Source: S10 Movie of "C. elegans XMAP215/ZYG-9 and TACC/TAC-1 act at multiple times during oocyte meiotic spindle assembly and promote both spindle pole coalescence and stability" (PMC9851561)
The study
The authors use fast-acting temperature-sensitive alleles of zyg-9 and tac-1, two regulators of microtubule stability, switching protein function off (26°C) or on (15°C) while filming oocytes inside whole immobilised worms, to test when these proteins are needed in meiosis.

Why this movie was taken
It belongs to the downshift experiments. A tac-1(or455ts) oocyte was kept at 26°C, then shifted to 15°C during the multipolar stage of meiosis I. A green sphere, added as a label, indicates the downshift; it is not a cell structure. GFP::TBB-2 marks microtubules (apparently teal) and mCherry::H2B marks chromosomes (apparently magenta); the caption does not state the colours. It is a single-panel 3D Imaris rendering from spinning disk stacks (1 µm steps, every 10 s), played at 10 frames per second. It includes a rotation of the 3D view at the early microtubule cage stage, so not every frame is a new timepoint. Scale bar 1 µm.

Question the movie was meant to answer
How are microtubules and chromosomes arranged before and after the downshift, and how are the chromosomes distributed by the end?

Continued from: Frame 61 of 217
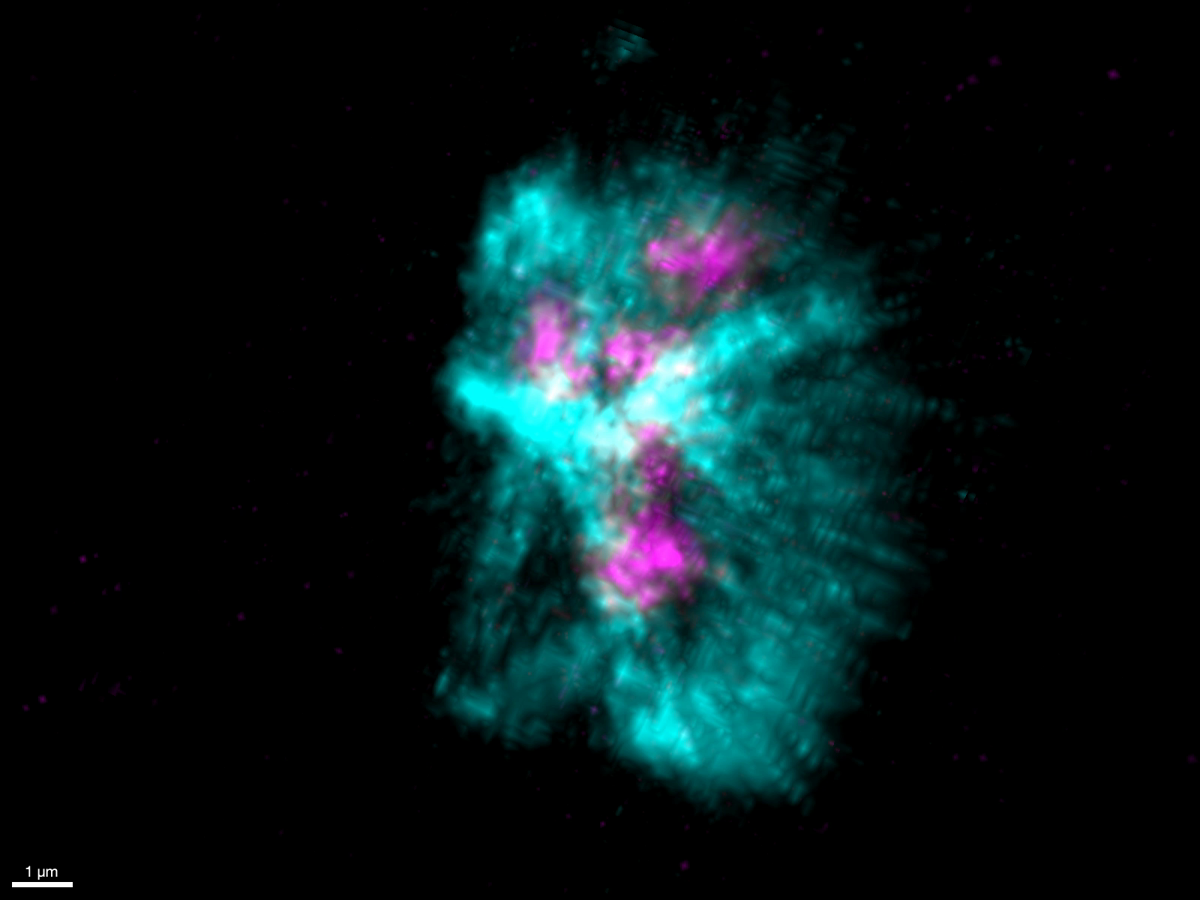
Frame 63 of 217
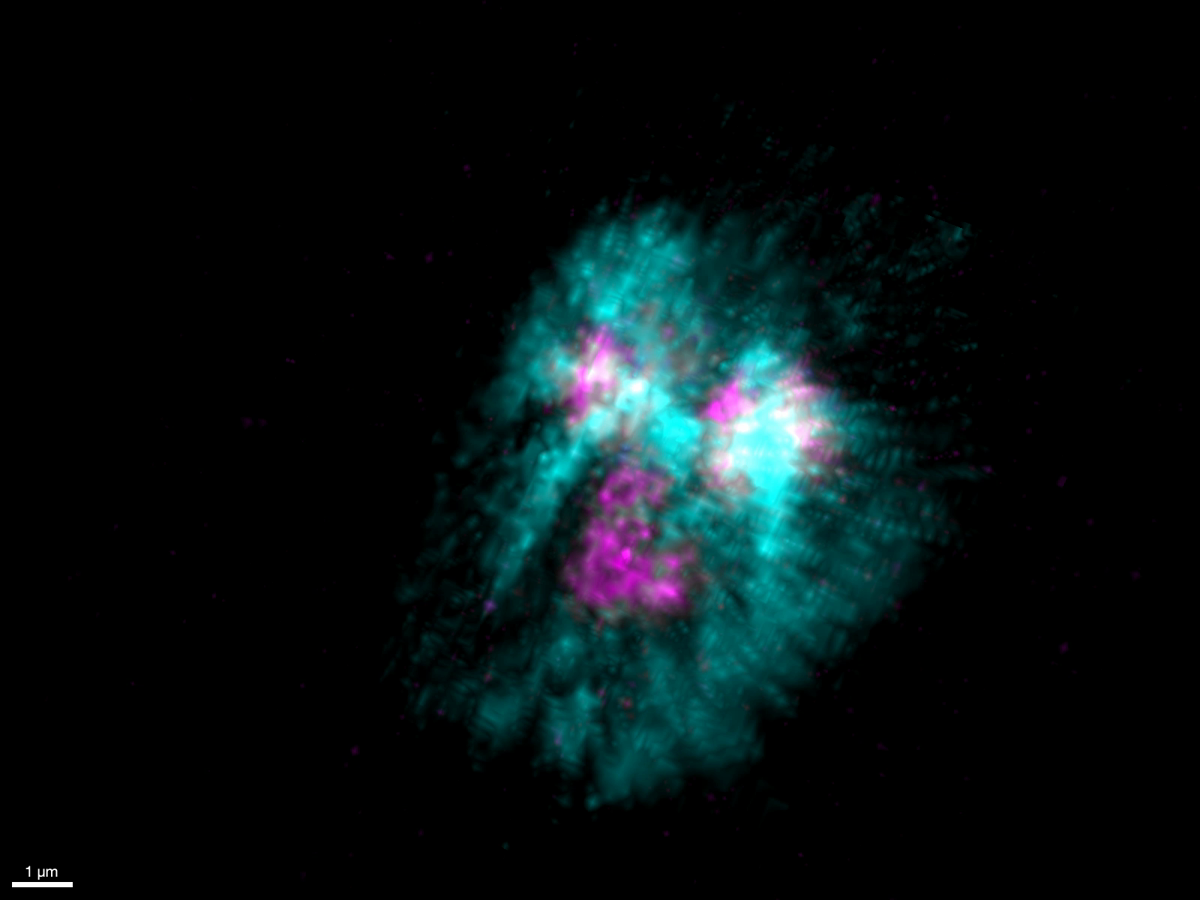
The oocyte keeps its central microtubule accumulation, and still has no pair of poles. GFP::TBB-2 first forms a broad bar beneath the upper bivalents, then becomes lopsided: one end brightens and swells while a dimmer dense site remains roughly 2.5 µm away, still bridged to it. Bundles run from both sites along either side of the lower H2B masses, which occupy a microtubule-poor pocket. Minus-end-directed motors and crosslinkers may be gathering microtubules into separate early poles, but the change spans only one interval, and a tilt of the bar could look the same.

The brighter site is flanked by H2B, including what may be the previously outlying upper bivalent. Chromosomes thus surround it rather than lining up between two poles. The lower masses separate and close up again within two frames, so this is not segregation. The outer GFP::TBB-2 network persists but loses its bright distal patch, perhaps as microtubules turn over or leave the well-resolved depth. TAC-1 should still be inactive, since no downshift is marked.

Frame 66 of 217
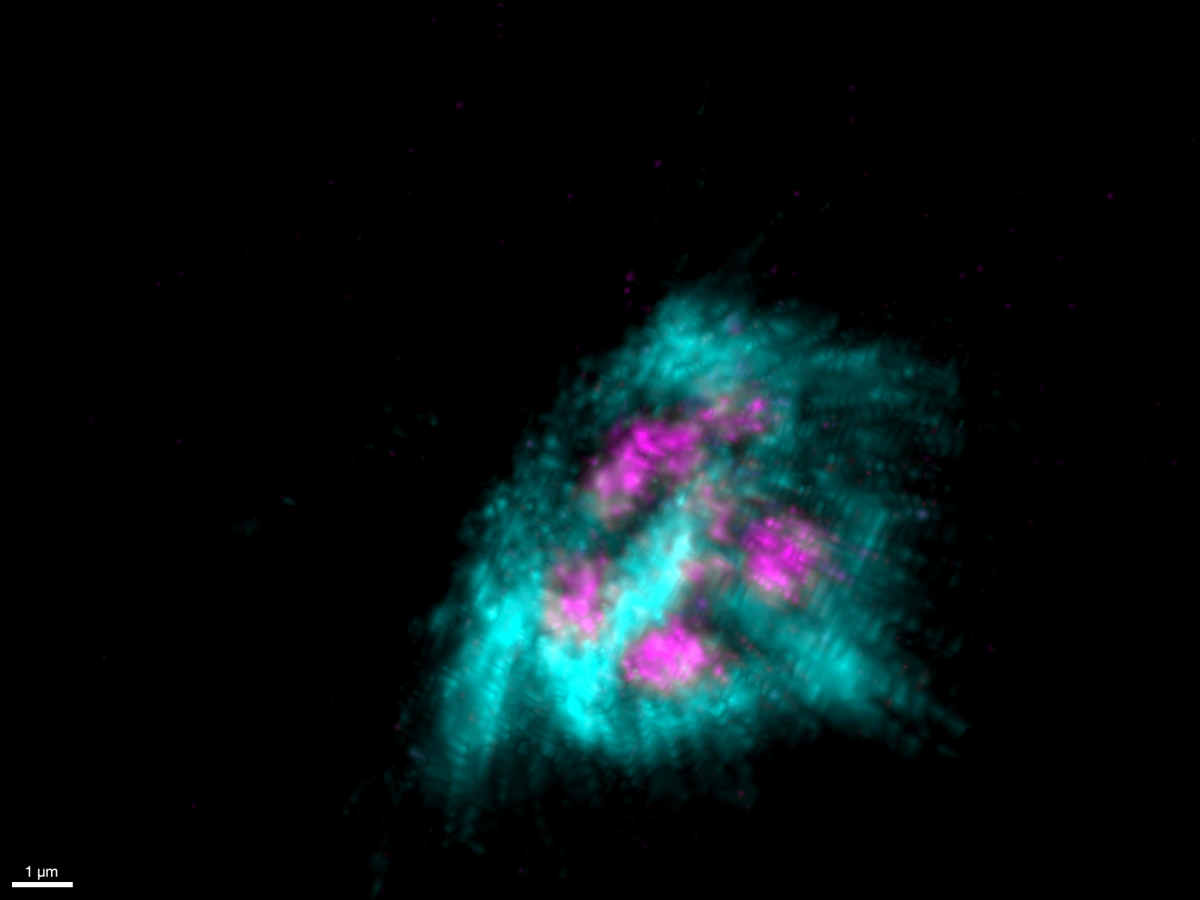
The oocyte keeps rearranging the dense microtubules among its bivalents without settling on any poles. The dimmer of the two bright sites fades by the next timepoint, leaving one focus from which bundles fan out beside H2B; that focus is gone one timepoint later, and a single GFP::TBB-2 bar then takes shape and brightens, reaching about 3 µm with its lower end spreading into the outer network. Foci this short-lived could be unstable early poles, which in other work fuse and break apart without ZYG-9 (PMC7328010), or an elongated bundle tilting in depth.

The bivalents flank this bar. Four prominent H2B masses and fainter ones are spread around it, with no plate and no opposed pair of poles, so their wider spacing is not segregation. The whole arrangement changes abruptly and then settles, which suggests spindle reorientation or worm motion more than individual chromosome movements.

Crosslinkers and motors probably bundle microtubules that assemble near chromatin, and inactive TAC-1 may leave them internal rather than peripheral. The two bright H2B spots outside the spindle appear only once, so they do not show chromosome loss. No downshift is marked yet.

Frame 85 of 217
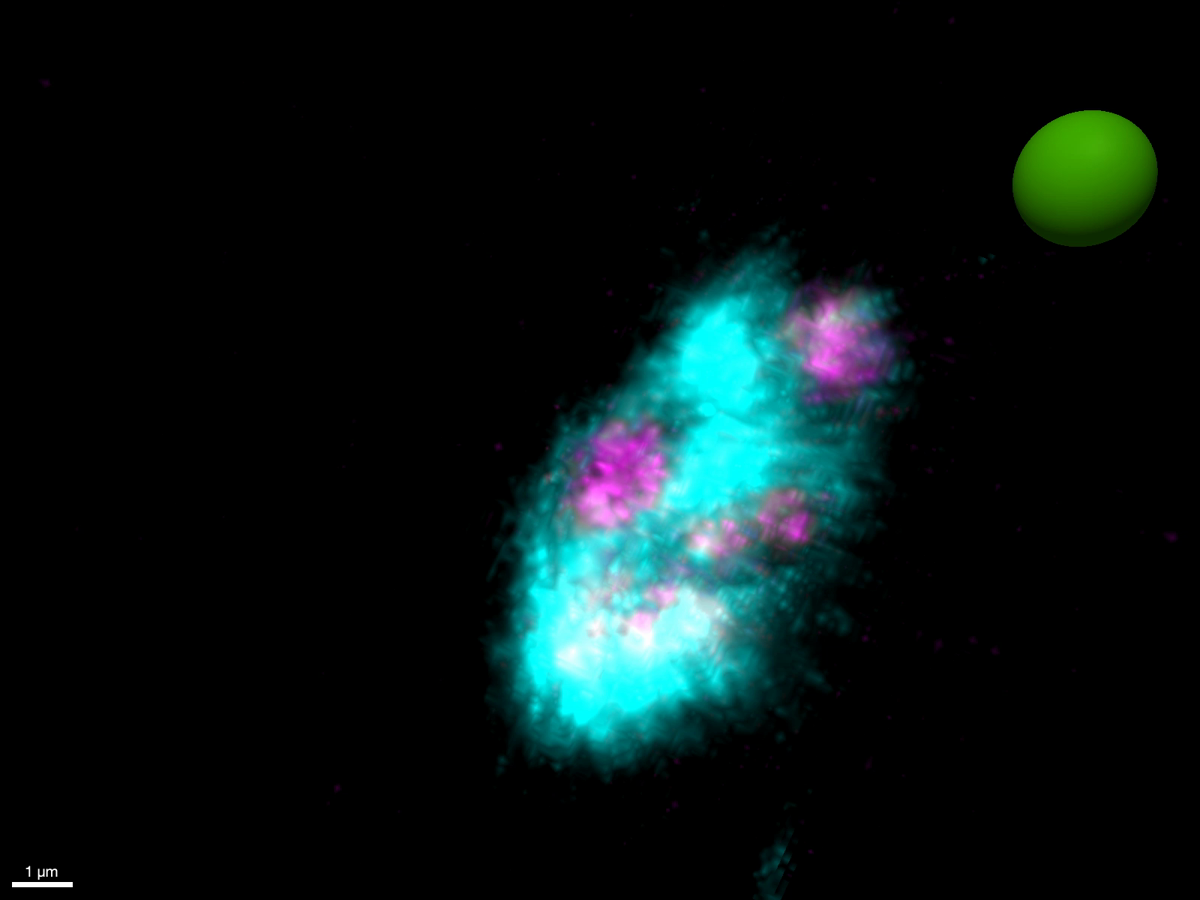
The oocyte moves from an open network into a compact multipolar spindle, then draws it out toward two ends, all before the downshift marker appears. With TAC-1 still inactive, GFP::TBB-2 first withdraws into a roughly three-cornered array with bivalents inside, each corner holding dense microtubules. The array then shrinks, its projected area falling by about a third while its signal grows denser, and a thick internal band builds up over several timepoints, strengthening the case for microtubules bundling among the bivalents. Crosslinkers and minus-end-directed motors probably drive this, though the brightening could partly reflect a change in depth.

Over the last few timepoints before the marker, the corners give way to an elongated shape with a broad dense site at one end and a second toward the other, stretching to about 9 by 5 µm by the marked downshift. These may be poles, but the bivalents show no alignment between them: one lies outside the upper site, one on the flank, and others between or overlapping the lower mass. Because the two-ended layout is already forming before the marker, it cannot be credited to restored TAC-1, although reorientation may exaggerate it.

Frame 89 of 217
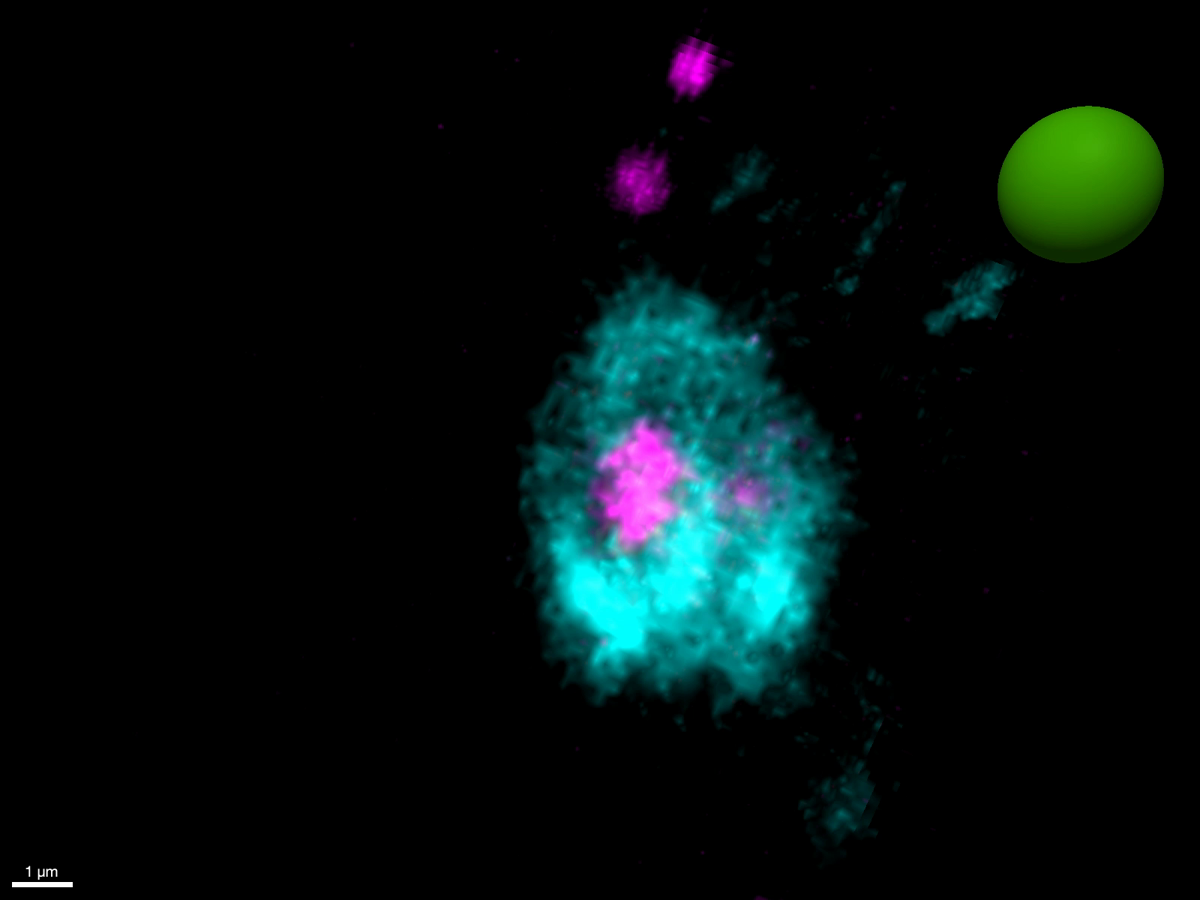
After the downshift, the oocyte has not yet built a stable bipolar spindle. For about three timepoints GFP::TBB-2 stays dense at both ends, over a spindle roughly 9 µm long, with most bivalents between them, so the two-ended arrangement I treated cautiously at the marker was more than a momentary view.

At the last timepoint the spindle looks about 7 µm long and rounder, with its upper end dim and three dense foci toward the lower side. H2B goes from several masses to one large mass and a faint neighbour at the same moment, both signals drop sharply together, and microtubules outside the spindle come into view. A tilt or shift that leaves only part of the spindle in the imaged depth explains all of this better than remodelling or congression. The three foci may still be real unmerged poles, which would fit a multipolar spindle.

One H2B spot beyond the spindle persists over three timepoints, joined by a second, but about six masses were still visible inside alongside it, so it is probably not a lost bivalent. Nothing here yet shows an effect of reactivated TAC-1.

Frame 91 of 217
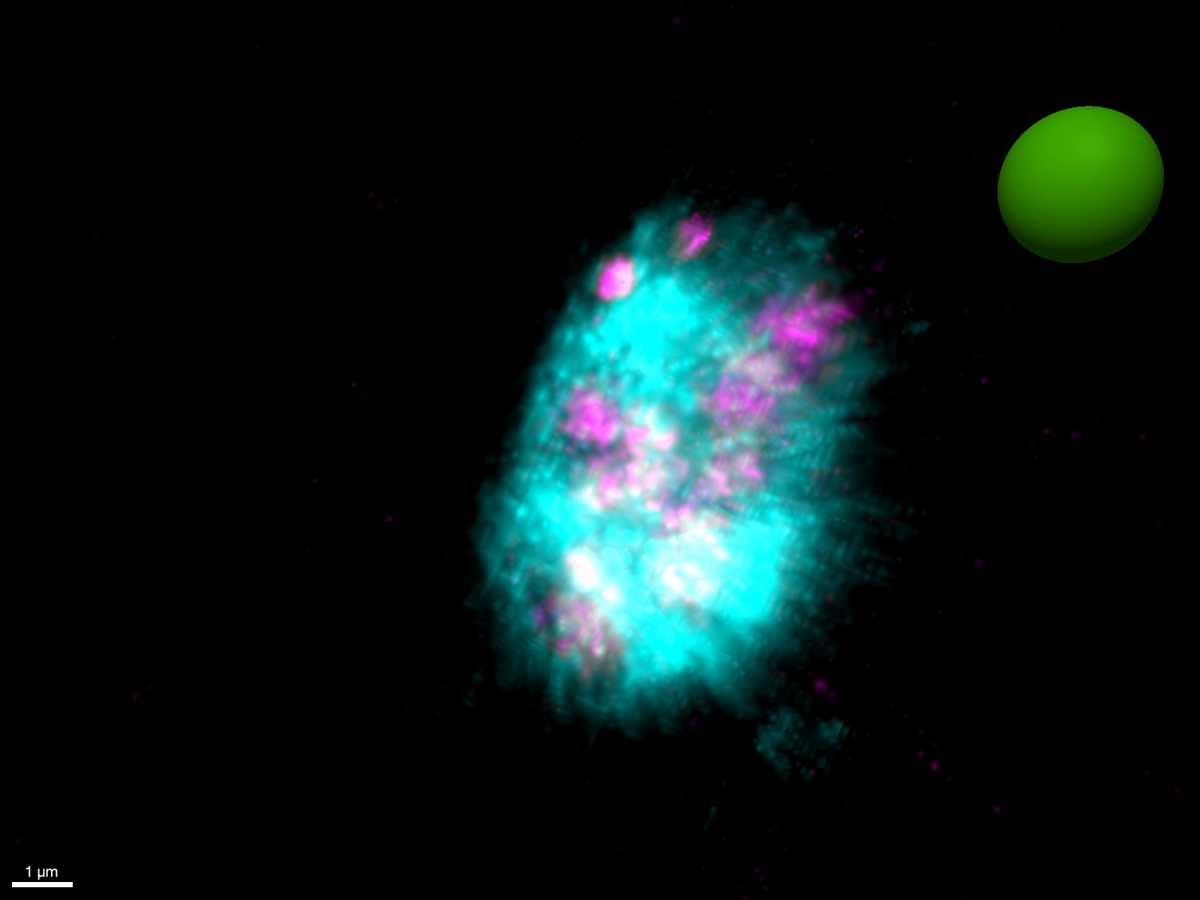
The oocyte still has a multipolar spindle with unaligned bivalents, and reactivated TAC-1 has produced no clear rescue yet. Dense GFP::TBB-2 returns at the upper end within one timepoint, and the spindle is again about 9 µm long, confirming that the shorter, rounder shape was only a partial view.

The same arrangement holds over two timepoints: one dense upper site and a broader lower region with two dense areas, which may be poles that have not merged. H2B again resolves into several masses, so the single large mass was not congression. They spread from the upper flank through the middle into the lower dense region, where at least some overlap microtubules in projection, rather than forming a plate.

Two small H2B spots now sit at the upper edge. They may be the outlying spots seen earlier, but their changing number and position make it unsafe to call them bivalents or chromosome movement.

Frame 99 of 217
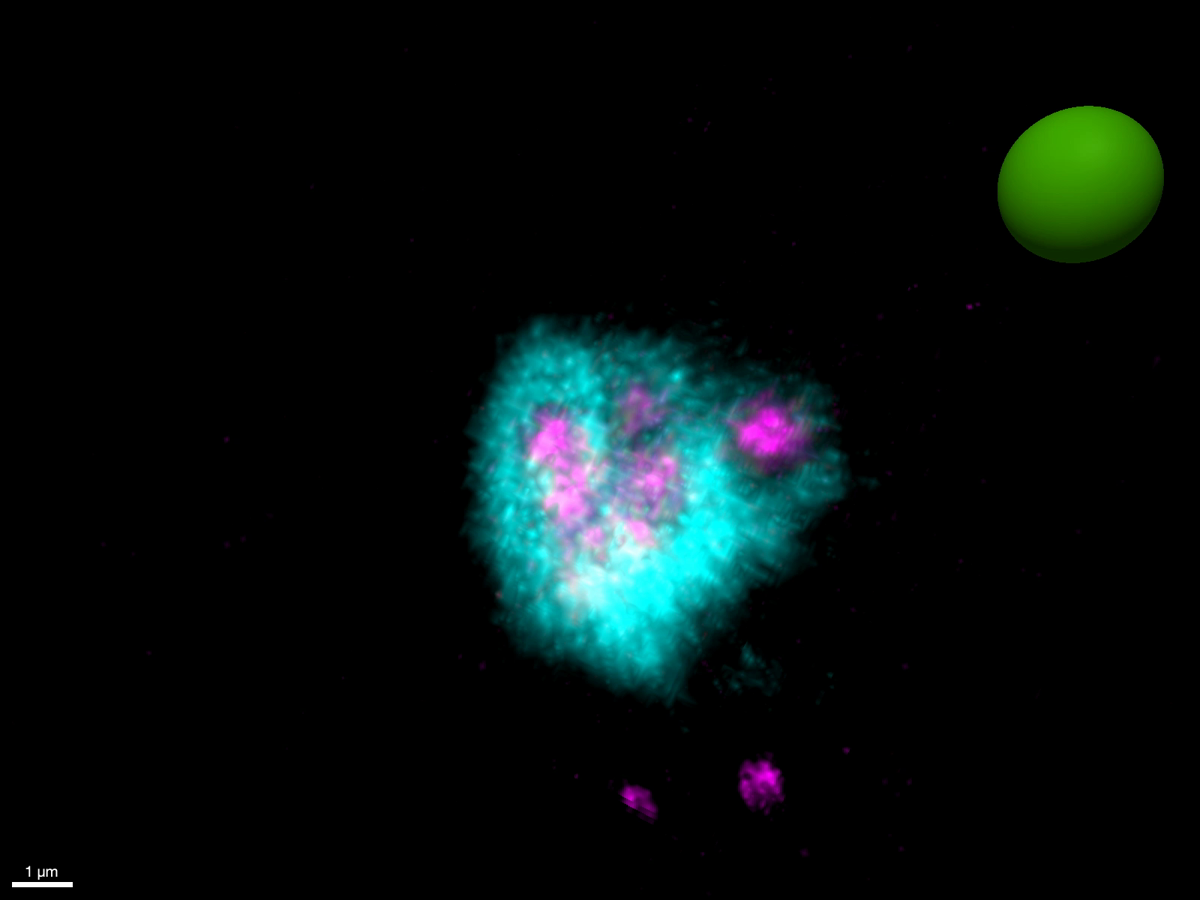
The oocyte is changing from an oval spindle into a roughly triangular one, with no stable two-pole axis yet after TAC-1 reactivation. Dense GFP::TBB-2 at the upper end fades over several timepoints, while the lower side becomes the dominant dense region. This could mean poles are merging or microtubules are redistributing, but tilt may contribute, and the last drop in size, from nearly 8 to about 6 µm, occurs in one step and should not be read as compaction.

One bivalent becomes more isolated on the flank and stays there for several timepoints, with microtubules extending toward and around it to form one corner. It may have its own microtubule attachments or occupy an unmerged spindle arm. The remaining H2B masses lie among internal microtubules, not on a plate, so this is not segregation.

Two to four compact H2B spots now appear beyond the spindle without comparable microtubule signal. Their changing number while the bivalents remain inside argues against lost chromosomes; they may be sperm nuclei nearby.

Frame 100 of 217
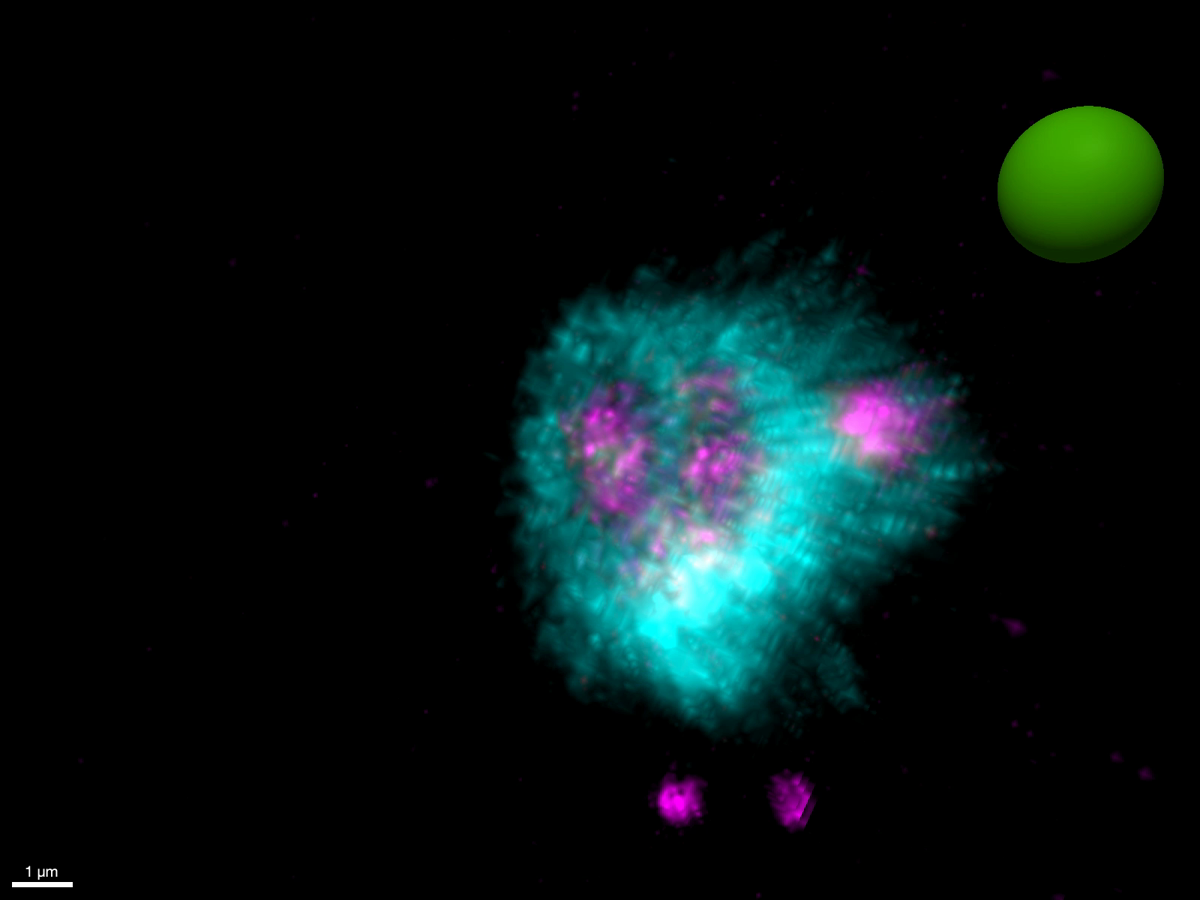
The oocyte keeps the same roughly triangular, unaligned spindle after TAC-1 reactivation, and this single step shows no pole merging or congression. GFP::TBB-2 is still densest on the lower side, where it overlaps some H2B. One bivalent still occupies the flank corner and the others lie among the internal microtubules, so the asymmetric layout is not just one momentary view.

The spindle's outline goes from about 6 to 8 µm, undoing the earlier one-step drop and supporting the view that it was not compaction. The flank bivalent sits nearly 1 µm farther from its central neighbours, with microtubules filling the space between. Poleward pulling or spindle growth could do this, but the whole spindle shifts and its texture becomes streaky at the same moment, so tilt or worm movement is more likely.

The two H2B spots outside the spindle persist without associated microtubules, and they do not spread apart with the spindle, which fits separate objects.

